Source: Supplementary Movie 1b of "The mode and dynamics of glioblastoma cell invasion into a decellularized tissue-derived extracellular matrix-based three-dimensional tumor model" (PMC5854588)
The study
The authors grow patient-derived human glioblastoma cells, cultured as tumorspheres, inside 3D hydrogels in PDMS microwells. They compare a gel made mainly from decellularized patient brain tissue with a plain collagen gel, and also test inhibitors of matrix-remodelling enzymes.

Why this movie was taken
It belongs to the live imaging of cells in the two gels. The caption gives only the movie number; the text cites 1a and 1b for the collagen gel, so this is most likely collagen, with no inhibitor mentioned. It is a single greyscale transmitted-light view with no visible fluorescent marker, from an inverted confocal microscope. The assay runs for up to 72 h, but the interval, the time span of this clip and the scale are not given. A dark mass lies at the lower left; nothing in the frames is labelled.

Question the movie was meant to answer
How do individual cells move in this matrix over time, what shapes do they take, and how steady is their movement?

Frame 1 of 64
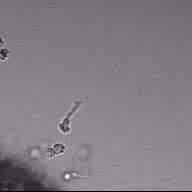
A few glioblastoma cells have already left their tumorsphere, the dense mass too thick to pass light, and now sit singly or in pairs in a hydrogel that is most likely collagen. The clock on a wider companion view containing this field puts this moment 14 h into the recording, with 15 min between frames. In other work, invading cancer cells extend an actin- and microtubule-supported process, grip the matrix through integrins and pull with myosin II [PMC10605924]; glioma cells also use myosin II to deform the nucleus in tight gaps [PMC5293275]. In collagen, a nucleus that deforms in a pore and then springs free makes movement saltatory [PMC6627020]. This movie asks how steady that cycle is and what shapes the cells adopt.

At the start, one cell is clearly polarized: a compact body, probably holding the nucleus, faces the mass, while a single process about twice as long as the body points into open gel. That suits a leading process before the body follows, though a trailing tail cannot be excluded until the cell moves. Nearer the mass, two rounded, touching profiles show no process; they may be unpolarized cells, a recent division or dying cells. Other bright or blurred bodies lie at different depths, confirming a three-dimensional culture.

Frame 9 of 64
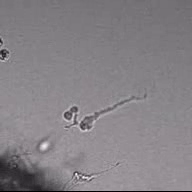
The two leading cells use the same extend-then-pull machinery, but only one turns it into travel. The profiles nearest the mass, which I thought might be unpolarized or dying, become a migrating cell that sends a process into open gel and ends with one several body lengths long. Its body lags, then jumps forward as the process base thickens and shortens again. That saltatory rhythm suits firm grip at the front followed by myosin-driven pulling of the nucleus, though neither is labelled.

The first cell also lengthens its process forward, confirming a leading process, but then withdraws it abruptly while its body stays put, probably because its adhesions failed. It is now two-lobed: cytoplasm bulging ahead of the nucleus, or possibly division. A forked process between it and its neighbour's rear is probably its new sideways probe, though the neighbour's tail is possible.

Near the mass, another cell spreads and grows a thin process, and fine protrusions appear at the edge, so invasion is recruiting more cells.

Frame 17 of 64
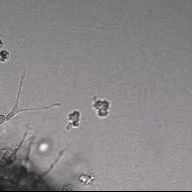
Both leading cells lose their grip on the gel and stall, so invasion here is stop-and-go. The travelling cell first completes its pull: its body moves forward while the process tip holds its place, as expected if front adhesions bear the load. The front then collapses back quickly into the body, leaving a compact, lobed cell with small surface bumps. Adhesion loss with high cortical contractility would produce this, but preparation for division or early death remains possible.

The forked process does belong to the first cell, since the neighbour moves off without it. That cell then reverses polarity, sending a thin process back toward the mass; it breaks up or leaves focus distally, shrinks to a stub, regrows briefly and withdraws again.

Near the mass, the spread cell also loses its process and contracts. Meanwhile, several straight processes grow from the mass edge, and another cell enters with two long branches, probably testing alternative paths.

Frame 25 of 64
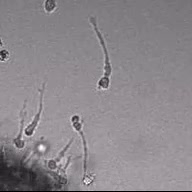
The cells now show what the stall was for: each rebuilds polarity and chooses a new direction. After more than two hours nearly in place, the rounded travelling cell puts out a small bumpy lobe, which becomes a process several body lengths long. The body stays put at first, then narrows into the process base as linked lobes and advances, probably as myosin forces the nucleus through tight pores. This weakens my death and division readings for that cell.

The branched cell withdraws its side branch and appears to follow the other, its body moving quickly out to the edge of view. Keeping the better-anchored branch would explain this, though adhesion is not visible.

The first cell regrows its process toward the mass, reaching the bright cell that contracted earlier and still sits there, granular and without a process. The first cell's own two-lobed body barely moves, so extension alone does not guarantee travel.

At the mass edge, the straight processes prove to be leading processes: rounded bodies emerge behind them. Two cross, then their cells separate, so these cells invade individually.

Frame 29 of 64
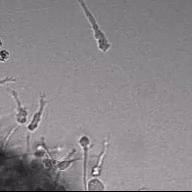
The cells now show the two-step cycle clearly, with the body moving in jumps while the process grows between them. The travelling cell's body jumps forward, rounds up and pauses while its process extends out of view, then jumps more than a body width within one 15-min frame, becoming long and angular. Myosin pulling against a gripped front would explain this, with the nucleus probably setting the pauses.

The first cell's two lobes merge into one round body that slides toward the mass behind its lengthened process. This argues against division and revises my earlier point: extension did lead to travel, after a delay.

At the mass edge, one cell's body spreads sideways, breaks into small lobes, then regathers well ahead, as if its contents squeezed through a narrow gap. Its neighbour sends out a side branch and largely withdraws it, but barely advances.

The contracted bright cell, granular and motionless for nearly three hours, smooths and grows a long process, so its collapse was a pause, not death. A large pale round body beside it is unexplained.

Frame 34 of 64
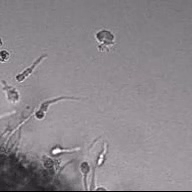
The travelling cell loses its polarity a second time. Its long process collapses into a bumpy column and then a compact lobed cluster, while its rear stays near the same place, so the front probably lost its grip while the cortex kept contracting. It then becomes a broad, smooth body with a ragged fringe on the side toward the mass. This could be a switch to bleb-like, weakly adhesive movement, though a large bleb of a stressed cell looks similar.

Other cells keep exploring. The forked cell near the mass keeps one branch, which turns and lengthens into open gel; its body stays behind, rounds, and only lastly begins squeezing into the process base. A cell entering nearby also resolves its fork into one process and advances. Beside the mass, a second bright cell, probably the blurred sphere seen there since early on, shows a process.

The first cell slides back along its process, passing through linked lobes, as expected if its contents move through a narrow track. The bright cell that had been granular withdraws its process, leaves a bright spot at the old tip, regrows along the same line, then moves its body forward. A remaining anchor or opened path may guide it.

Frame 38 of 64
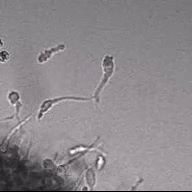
The travelling cell repolarizes and heads back toward the mass. Its ragged fringe disappears, a small stub forms on the same side, and by the next frame the stub is a straight process several body lengths long; the body then jumps about two body widths after it within 15 min. This argues against my stressed-cell reading. The lobed and blebby phase probably served as a pause while actin and microtubules reorganized around a new front, much as blebbing accompanies reorientation between runs in zebrafish mesendoderm cells [PMC5010735].

The first cell finishes its slide along its inward process and is leaving the view close to the mass, so one of the two early leaders has gone back.

The formerly forked cell finally draws its rounded rear into the process base, ending as a spindle with a short tail, as expected when myosin pushes the nucleus through a tight gap. Its process now meets the travelling cell's tip, which could be true contact or overlap in depth.

A small cell near the mass also switches ends, losing its outward stub and probing toward the mass, with one withdrawal and regrowth. The cell farther out advances steadily, then its process shortens and beads, probably another loss of grip. Travel is not consistently outward.

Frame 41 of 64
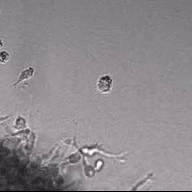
The two cells whose tips met both lose their fronts within three frames, but only one clearly finds a new direction. The travelling cell first completes a pull: its rear moves more than a body width toward the mass while its tip stays put, so its contents fill the process as a chain of lobes. Only then do these withdraw into two lobes and one compact, lumpy body, more than three body widths back toward the mass from where the process formed. The formerly forked cell withdraws its long process to a thin remnant, extends another from its rear to the mass, and appears to slide back along it, though crowding obscures its identity. Contact inhibition of locomotion, in which touching cells collapse their fronts and repolarize away, would explain the losses, but the travelling cell kept moving toward the contact first, true contact is unproven, and these cells also collapse alone.

The cell farther out reverses without visible contact: its shortened process disappears, a thin one grows from the opposite end, and the body follows. The small round cell follows its process toward the mass.

Invasion still continues: a body emerges at the mass edge behind its process, then rounds, while its bright neighbour lengthens a process with a forked tip outward.

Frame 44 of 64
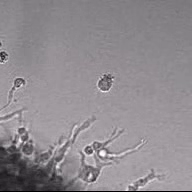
Cells at the mass edge now invade side by side. Several nearly parallel processes lengthen together and converge, then one extends well beyond the others as a thickened body gathers at its base. They may share a path through aligned or already loosened fibres. Their close crossing without collapse weakens my contact-inhibition reading, although depth could still separate them.

The bright cell commits to one direction: its forked tip resolves into one longer process while its body rounds up behind, before any large advance. A neighbour extends a forked process, and the cell below broadens into a multipolar profile, though a brighter cell overlaps it, so some of its arms may not be its own. Farther along the mass edge, another cell, the lower cell, enters behind a bumpy process.

The reversed outer cell briefly forks, keeps one process and lengthens it toward the mass. Its rounded body follows, supporting a lasting polarity switch. The former travelling cell stays put, but its surface bumps gather on the side away from the mass. This could be local cortical weakness preceding a new front, though stress remains possible.

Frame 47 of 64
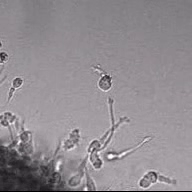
The crowd at the mass edge breaks into individual cells, and extension keeps alternating with collapse. The longest of the parallel processes crumples at its tip into a cluster of small lobes, yet its body still pulls free of the mass, leaving a detached, bumpy column. Its adhesions probably failed while myosin kept squeezing the cortex into blebs. Nearby processes also withdraw, so my shared-path idea gains no support.

Beside them, the multipolar cell narrows into a lobed, curved body and squeezes past its neighbour. Two processes from this pair cross, and one lengthens rapidly into open gel; neither front collapses, which again argues against consistent contact inhibition. New teardrop-shaped cells emerge behind them.

The former travelling cell sprouts a branched process where its surface bumps had gathered, supporting the idea that they marked a future front and arguing against dying. The lower cell's body advances in linked lobes behind a shortening process, while another cell bends its process toward the mass and gathers its body behind it.

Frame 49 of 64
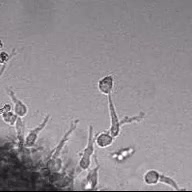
Contact between two cells goes with different outcomes here. The process that lengthened into open gel reaches the former travelling cell and holds, and its own body then squeezes into the process base and becomes a spindle, so touching did not collapse that front. The former travelling cell instead loses its branched process and is left angular, so those surface bumps did not mark a lasting front as I had suggested. Contact might have favoured that withdrawal, but the branch was already fading as the tip arrived.

The spindle's partner rounds up while its probable process becomes thin and beaded, and the bright cell shortens abruptly into a row of lobes. Lost grip with continued cortical contraction would explain both.

The lower cell merges its two lobes behind a lengthening process, completing another nuclear squeeze. The bumpy column first smooths into two lobes, then probably slips back toward the mass, while at the edge new teardrop cells keep extending outward.

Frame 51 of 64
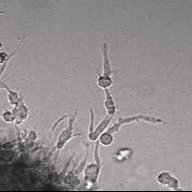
The former travelling cell repolarizes away from the neighbour touching it. Its outward side first becomes ragged, then sends a straight process, longer than its body, into open gel, while the spindle's tip stays at its rear. That suits contact-guided repolarization, but bumps and a short-lived branch arose on this side before contact, so I dismissed them too early as markers of a future front.

The spindle's partner keeps its body round while its beaded process lengthens and becomes more continuous, so my lost-grip reading was wrong. Another cell forks, keeps its first branch, and moves its body into a second branch ending at the spindle's rear. It may be following a path already loosened by the spindle, though matrix changes are not visible.

Nearer the mass, a forked cell pulls its body free into a spindle with thin tails, while a neighbour loses its process and rounds up. The lower cell again advances as linked lobes.

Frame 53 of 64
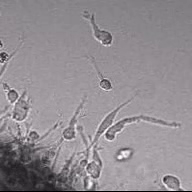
The chain of touching cells breaks up, and the leading cells advance separately. The former travelling cell completes its outward turn: its body jumps forward twice, by more than one and then about two body widths in successive 15-min frames, while its process forks at the tip and bends to a new angle. It keeps going after losing contact, so any cue from its neighbour was at most a trigger.

The spindle follows into the space its neighbour has just left. Its body moves forward more than a body width, already carrying a thin oblique process, and only then rounds up. It could be using a path the first cell opened, though matrix changes are not visible. The cell behind it drops its first branch and veers off as a long spindle, so it does not keep to the same line.

The first spindle's former partner finally squeezes its rounded body into its long process, completing the delayed pull, probably once myosin overcame nuclear resistance. Nearer the mass, another cell does the opposite, rounding up and losing its side branch while its main process lengthens. The lower cell merges its two lobes into one compact oval.

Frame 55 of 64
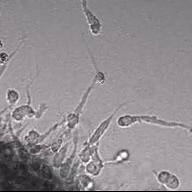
Extension now pays off as travel for several cells. The former travelling cell keeps advancing as its process resolves the fork and lengthens out of view, and its beaded process base thickens into an elongated body, probably as myosin pushes the contents through. The long-process cell draws its curved body forward into a compact rear while its tip keeps extending. Nearer the mass, the rounded cell finally moves into its process base, completing the delayed pull.

That cell's process reaches the small round cell, the former spindle, which becomes bumpy and advances most of a body width along its own process. Because that process existed before contact, any push or cue is uncertain. The cell that had veered off instead withdraws its tip and slips back toward the mass, so its veer was not lasting.

A broad cell near the mass becomes multipolar, sending out one thin and one wider process. A thin process now links another cell to the bright body; its owner is unclear. The lower cell, a compact oval before, is now cleft into two similar lobes. Rounding followed by an equal cleft would fit cytokinesis, but its earlier lobes merged again, so squeezing is not excluded.

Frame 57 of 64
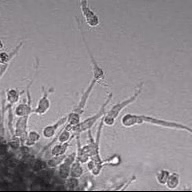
Cells at the mass edge surge outward, and the squeeze-and-regather cycle may now be mixed with cell division. A rounded cell there stretches into a chain of lobes, then regathers as a smooth body further along its process, as expected when myosin pushes contents through narrow gaps. Another body lies at its old position, however, so a newcomer or a division is possible.

The lower cell's lobes come together and then part into two angular bodies, which strengthens the division reading, although no chromosomes are visible. The multipolar cell's wider process fills into a second body, linked by a thin bridge; division or squeezing would both fit.

The veering cell moves outward again as its process lengthens and bends, so its slip back was only a pause. Behind it, another cell rapidly sends out a broad, branched extension. The small round cell becomes angular as its process lengthens, whereas the bright body is drawn back along its shortening link, probably as tension reels it in.

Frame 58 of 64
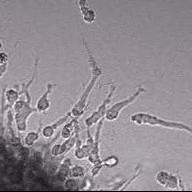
Several cells complete pulls within one 15-min interval, while fronts at other sites collapse. The long-process cell's round body becomes a tapered, lumpy column moved into its process base, and the lower branched extension becomes a detached cell whose blunt rear is drawn well forward while its tip advances only slightly. Front grip with myosin-driven rear retraction would explain both. The cell whose process reaches the angular cell also pushes its round body outward into its process base.

The angular cell ahead flattens as its thin process shortens and its base thickens and turns ragged, so cytoplasm may be entering it or the front may be failing. Near the left edge, a straight process vanishes abruptly, another loss of grip.

The lower cell's two bodies rejoin along one outline, weakening my division reading, though daughters can stay touching. The multipolar cell becomes one broad body pulled clear of the mass; its bridge shrinks to a stump, and the former second body becomes a teardrop with its own process. Two independent cells fit best, whether from division or prior overlap.

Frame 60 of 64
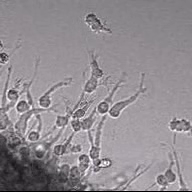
The former travelling cell loses its front and switches direction once more. Its outward process, which had run out of view, collapses into a lumpy body, and a new process then grows sideways, roughly along the invasion front. This is the same collapse-and-repolarize sequence it has shown before.

The cell linked to the angular cell pulls its round body far outward to sit directly behind it, while the angular cell's process shortens to a ragged fringe; crowding could favour that, but the process was already shortening. The blunt-rear cell squeezes through a two-lobed stage and regathers as a sphere at its process base, while its neighbour branches at the tip without moving much. The long-process cell draws its rear outward and becomes bumpy, probably through strong cortical contraction, with its process still reaching beyond the view.

The lower cell's two bodies overlap as one large round outline and then separate as two smaller round bodies side by side. That outline is wider than the single cell was earlier, so two overlapping cells fit it better than mitotic rounding now; division, if it occurred, was probably earlier. Near the mass, the broad body resolves into a round cell and a curved, elongated one, so overlap or division had hidden two cells.

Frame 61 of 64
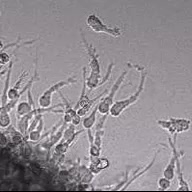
The lower pair now behaves as two cells, and at other sites stalled fronts regrow. One of its touching round bodies moves away and tapers into a process while its partner stays round behind it. The pair's bodies, when round, are about three-quarters as wide as the earlier single round cell, so each holds less than half its volume, roughly as expected for daughters regaining motility at different times, though earlier overlap of two cells is still possible.

The angular cell's ragged fringe becomes a bumpy column with a long, thin process, so I was too ready to link its shortening to crowding. Actin and microtubules probably rebuilt the front there; the round body at its base may still be the cell that moved in behind. Beside it, another straight process appears, its owner uncertain. The blunt-rear cell's sphere starts into its process base, while its neighbour resolves the fork but bends its beaded tip sharply sideways.

The former travelling cell, still the farthest out, merges its lobes behind a lengthening process, and the bumpy outer cell sends a stub toward the mass. Near the mass, more bodies appear along existing processes, and the crowded cells become lobed or teardrop-shaped, probably as myosin pulls them outward.

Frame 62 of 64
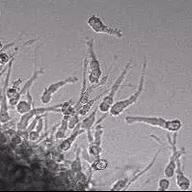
The bumpy outer cell, which was moving outward behind its long process, reverses polarity and builds a front within one 15-min interval: its short stub toward the mass becomes a smooth process several body lengths long, and its lumpy body regathers as a small sphere behind it. This supports the view that a blebby phase is a pause before repolarization, probably with cortical contraction easing as microtubules and actin fill the new process.

The neighbour of the blunt-rear cell abandons its bent tip and extends straight ahead, so that sideways turn was only a probe. The curved cell nearer the mass draws its round rear into a lumpy column while its tip barely advances, completing a pull. At the mass edge, a lobed cell becomes a clearer teardrop, while one of the clustered round cells turns bumpy.

Fronts also fail: the angular cell's long tip shortens, and near the left edge a process collapses into fragments as its body becomes two-lobed. In the lower pair, the rear cell stays round with no process, consistent with daughters regaining motility at different times, but division remains unproven.

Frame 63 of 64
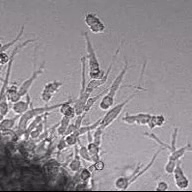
The leading cells contract hard in this interval, and the result depends on whether the front holds. The outer cell pointing toward the mass keeps its tip almost in place while its round rear is drawn about one and a half body widths closer, and its smooth process crumples into bumps. So blebbing can also accompany a successful pull, not only a pause, probably because strong myosin contraction raises pressure inside the cell. The former travelling cell and the curved cell instead lose their fronts: each collapses into a compact, lumpy body without advancing, so the curved cell's last pull did not lead to sustained travel.

The angular cell does the reverse, its ragged front smoothing into a longer taper. The neighbour that had straightened its bent tip becomes a spindle set slightly back, and its former distal process is left as a faint remnant. The outer member of the lower pair, now branched, begins squeezing into one arm, forming two linked lobes. At the mass edge, a teardrop probably pulls up its process and rounds, as other bodies emerge.

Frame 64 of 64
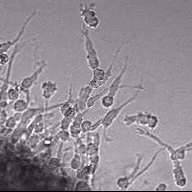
The cells end the clip still cycling between extending, pulling and switching direction. The former travelling cell, which had just lost its front, advances slightly and grows a tuft of fine protrusions on its outward side, so its lumpy collapse was again a pause before repolarization. The outer cell draws its rear closer behind a nearly fixed tip and forms lobes, as expected if myosin is still pulling against a held front. The branched lower cell withdraws its upright arm, lengthens the one slanting back along the front and gathers its body at the fork, probably with its nucleus at the branch point.

The angular cell draws its rear forward into a smooth spindle and leaves a separate round body just behind it, probably the cell that had been pressed against its rear. The curved cell stays collapsed. At the mass edge, bodies line up in a file, perhaps sharing a loosened path, though overlap in depth is possible. Near the left edge, a process lengthens as a body follows.

Overall, during nearly 16 hours these cells alternate spindle, branched and rounded shapes, and move individually in bursts, often reversing.

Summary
Glioblastoma cells leave their tumorsphere and cross a hydrogel, most likely collagen, by repeating two separable steps: they extend a long process, then pull the body into it. In other work, integrin-anchored processes pull with myosin II [PMC10605924], and deformation and recoil of the nucleus in collagen pores makes movement saltatory [PMC6627020]; nothing was labelled here, so that mechanism is inferred. The field belongs to a wider companion movie whose clock gives 15 min per frame, so the clip runs from 14 to 29.75 h. At frame 1 a few cells sat in the gel, one with a single process. By frame 9 another travelled in jumps behind its process; by frame 17 both had lost their fronts, and by frame 25 they had rebuilt them. The first then slid back to near the mass and left view (frames 28–38). The other, followed throughout, repeatedly lost and rebuilt its front and ended farthest out. From about frame 25 more cells emerged, and by frames 58–64 many occupied the nearby gel. One cell pair may have arisen by division: a compact oval (frames 52–53) was cleft into equal lobes (54–55) and ended as two smaller, independent cells (60–62).

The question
The cells move mostly individually, in bursts, and not steadily. The tracked cell covered about 26 body widths but ended only about 11 from its start. In more than half of the 15-min intervals it moved less than a quarter of a body width; the ten fastest carried half its path, up to about two body widths each, and it twice stayed nearly still for over two hours (frames 13–22, 41–51). Direction is unsteady too: it went more than three body widths back toward the mass (frames 37–40), and other cells reversed as well (frames 38–44, 60–62). Shapes alternate between spindles with one long process (frames 34, 49), branched forms (frames 17, 64), rounded bodies trailing a process (frame 49) and lumpy or blebby forms (frames 34, 63–64). These figures come from one hand-guided track; crowding makes many other late identities uncertain, and speed in micrometres is not available because the scale bar has no stated length. This clip alone cannot show what brain-derived matrix or enzyme inhibition changes.

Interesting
First, a lumpy or blebby phase often precedes a new front; in the tracked cell it did so repeatedly (frames 17–18, 34–36, 41–51, 59–60, 63–64). It could be a contractile reset of polarity, like the blebbing pauses that reorient zebrafish mesendoderm cells between runs [PMC5010735]. I am moderately confident, since blebs also accompany a successful pull (frame 63) and one cell was still collapsed at the end. Live actin and myosin reporters, with ROCK or myosin II inhibition, would test it.

Second, touching cells respond inconsistently: both fronts were lost soon after tips met at frames 38–41, though one cell first kept pulling toward the contact. Another held its front against a neighbour at frame 49, and that neighbour repolarized away by frame 51. Contact may bias polarity without dictating it. Confidence is low, because contact in depth is unproven; 3D imaging with membrane labels, comparing collapse rates with and without contact, would help.

Third, cells may reuse paths: a withdrawn process left a bright spot and regrew along the same line (frames 30–32), and a spindle moved straight into the space its neighbour had just left (frame 52). An anchor or opened track could guide both. Confidence is low; imaging fibres by reflection microscopy and blocking metalloproteinases would separate remodelling from existing fibre alignment.

